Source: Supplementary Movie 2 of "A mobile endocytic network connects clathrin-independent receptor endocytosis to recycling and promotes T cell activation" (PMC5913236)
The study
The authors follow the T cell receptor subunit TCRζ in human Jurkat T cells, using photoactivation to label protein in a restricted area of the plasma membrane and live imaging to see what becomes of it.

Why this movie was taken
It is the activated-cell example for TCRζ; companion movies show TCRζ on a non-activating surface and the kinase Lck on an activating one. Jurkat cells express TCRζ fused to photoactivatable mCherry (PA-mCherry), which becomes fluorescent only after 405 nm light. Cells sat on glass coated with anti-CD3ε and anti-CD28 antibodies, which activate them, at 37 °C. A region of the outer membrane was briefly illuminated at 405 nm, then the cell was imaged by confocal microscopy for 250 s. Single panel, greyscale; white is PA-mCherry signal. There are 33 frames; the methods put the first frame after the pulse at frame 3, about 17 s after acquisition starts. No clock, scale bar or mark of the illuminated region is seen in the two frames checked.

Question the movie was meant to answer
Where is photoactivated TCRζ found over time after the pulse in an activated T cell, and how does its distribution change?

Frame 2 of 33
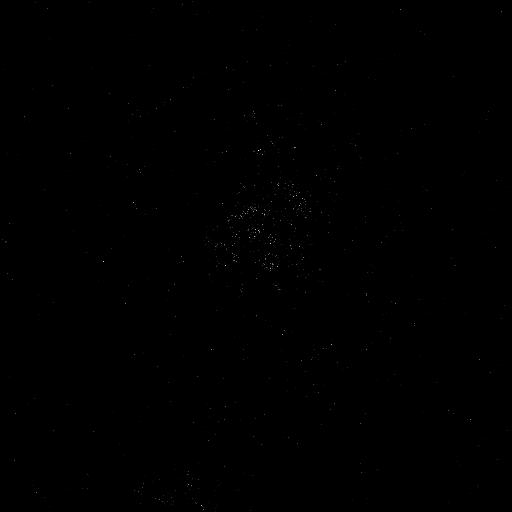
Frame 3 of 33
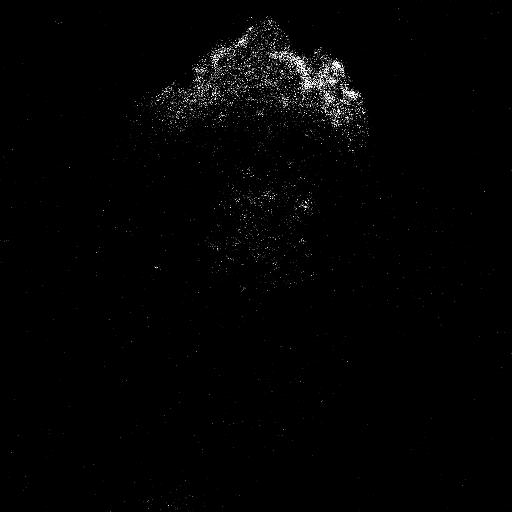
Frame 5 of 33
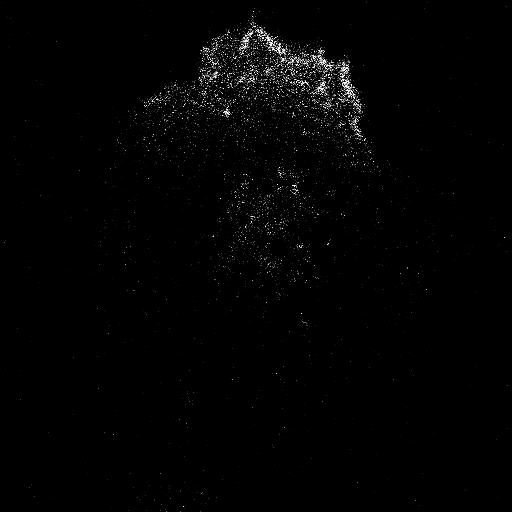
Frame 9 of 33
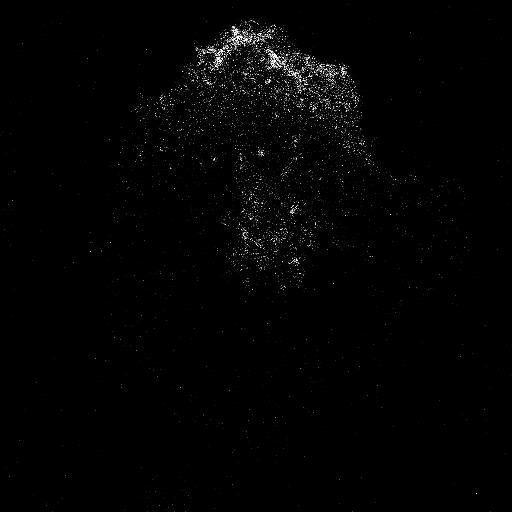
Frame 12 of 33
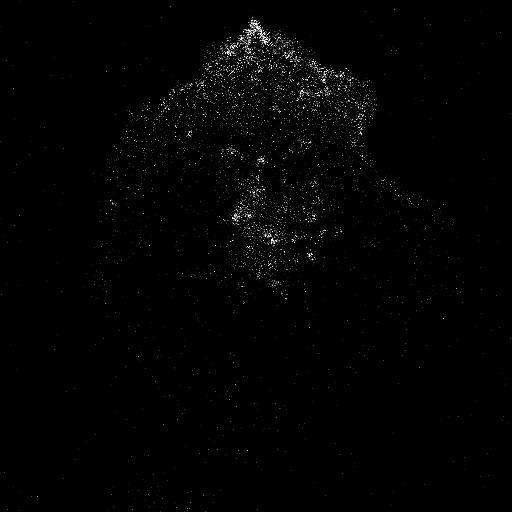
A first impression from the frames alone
The centre gains TCRζ with little or no lag, so some early cargo may have been inside vesicles when it was lit. The frames show the central signal stepping up across the pulse and then climbing from the next few scans, while the gap in front of it is still filling. Uptake from the surface followed by transport inward would normally give some delay (established knowledge). A lag-free rise suggests a second source: endosomes already lying in the lit margin, above or below the focal plane, that were converted directly and then moved inward (inference). One-photon 405 nm light would reach such vesicles. The notes treat stray conversion at the centre but not converted vesicles at the margin. This matters because the central gain would then report movement between endosomes as well as internalisation.

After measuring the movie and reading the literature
Prompt central receptor rise has ordinary explanations
In one activated T cell whose receptors were light-tagged at one edge, the centre brightens across the pulse and keeps brightening with no delay the movie can resolve (under about 16 s), and since stray light and fast uptake could explain this, a pool of vesicles already lit at the edge is neither shown nor excluded.

What is missing comes first: nothing here blocks endocytosis, separates surface from internal receptor, or confines the light in depth. The cause of the early central signal is therefore untested.

What is seen, in one activated TCRζ cell, is as the first reader said. The corrected central signal steps from about 2.1 to 4.7 across the pulse and climbs to 9.9 by frame 12, while the gap to the front is still filling. The fitted lag is zero, but simulations show that a lag of up to about two frames, or 16 s, could hide in this trace.

The step and the climb behave differently. A central step also appears in the one Lck cell, with a similar fold change (2.5 against 2.3), and at equal distance from the lit area the rest of each cell gains much less in most bands. The paper reports that Lck is not internalised, so direct conversion of protein already at the centre is the simpler reading. Against it, the flotillin-knockout step is weak, some Lck bands overlap, and other regions step slightly. The same laboratory later showed that 405 nm light reaches membranes above and below focus, which supports poor confinement but not specifically a sideways leak.

The climb is not shared by Lck: from frames 3-5 to 10-12 its centre gains no more than the rest of the cell (0.66 against 0.84), whereas TCRζ gains 4.34 against 0.67. It is nearly straight for 18 frames, and adding a finite early pool does not improve the fit. A margin punctum gained light after the pulse, which suits later loading but could be refocusing. The distance is only about 3 µm by the figure's scale bar (estimate), seconds of travel for a motor-driven vesicle (established knowledge). Fast uptake can therefore look lag-free here.

Pre-lit vesicles stay possible. The paper counts about 11 vesicles outside the centre at the first point after the pulse, and similar jumps occur in other cells. These could be vesicles already inside, pits still joined to the surface, or very fast uptake; reviewers raised the pit problem. A slowly emptying pool would also escape the fit. The knockout, which accelerates only from about frame 14, shows that a lag-free climb does not repeat in every activated TCRζ cell.

The paper plots the prompt central rise as counts in Fig. 3j but gives no lag analysis that I found. Verdict: observation real in one cell, cause undecided, interest low. Two-photon edge activation imaged each second would decide it.

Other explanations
A. Vesicles already inside the lit margin were converted and moved inward: some contribution about 30%, dominant about 10%. FOR: light not depth-confined; Fig. 3j gives about 11 vesicles outside the centre at the first post-pulse point, Lat-KO cells about 14, many for new uptake alone if that frame is about 1 s after the pulse. AGAINST: no early excess is needed; the followed punctum brightened; puncta under dynasore or CK666 hardly move, so early puncta may be membrane-attached pits. Fewer immediate vesicles in JCaM1 and P116 cells (about 5 and 3) suggest dependence on signalling, which fits either new uptake or a smaller pre-existing pool.
B. Diffusion in the plasma membrane over the centre: about 10% as main cause. Flanks reach 1-2.8 units, the late centre 30-34.
C. Conversion by imaging light or repeated scanning: about 5-10%. Frames 1-2 differ by only 0.2 in the corrected box and Lck does not climb above its surroundings.
D. Focus or gain change at the pulse: under 5%; outside and lower cell are flat.

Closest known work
PMC6763463 (opened by passages; same group, 2019): same 405 nm edge activation of TCRζ-PAmCherry; reports TCR entering Rab5 endosomes within seconds, and that 405 nm light aimed 2.5 µm deep converts TCRζ-PSCFP2 at membranes above and below focus, which two-photon light avoids. Differs: in the passages read it does not test edge pulses for pre-lit vesicles or stray central conversion. Left as new: only the measured central step shared by one TCRζ and one Lck cell. PMC5913236 (source, opened): Fig. 3j plots the prompt central count. PMC6706155 (not opened; search abstract): 405 nm Dendra2 conversion read by TIRF to follow surface protein. Searches: checks.

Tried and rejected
My first lag limit (one frame, 8-10 s) was too tight; simulations put it near two frames. My first Lck flank (+0.02 +/- 0.10, one frame) was replaced by distance-matched regions, which step slightly (+0.27 to +0.35). Sub-region lags: far centre 2.75 frames (0-7.5), so no near-to-far wave resolved. Early slope excess (frames 3-6, 0.81, 0.39-1.16, later about 0.52): not significant. KO hinge of 4.5 frames without background correction; corrected, it runs to the 8-frame search limit, so no KO lag is quoted. KO lit-zone puncta counts (14 at frame 3, 11-21 later) are confounded by bright membrane. Resting cell: shape changes prevent a fixed centre.

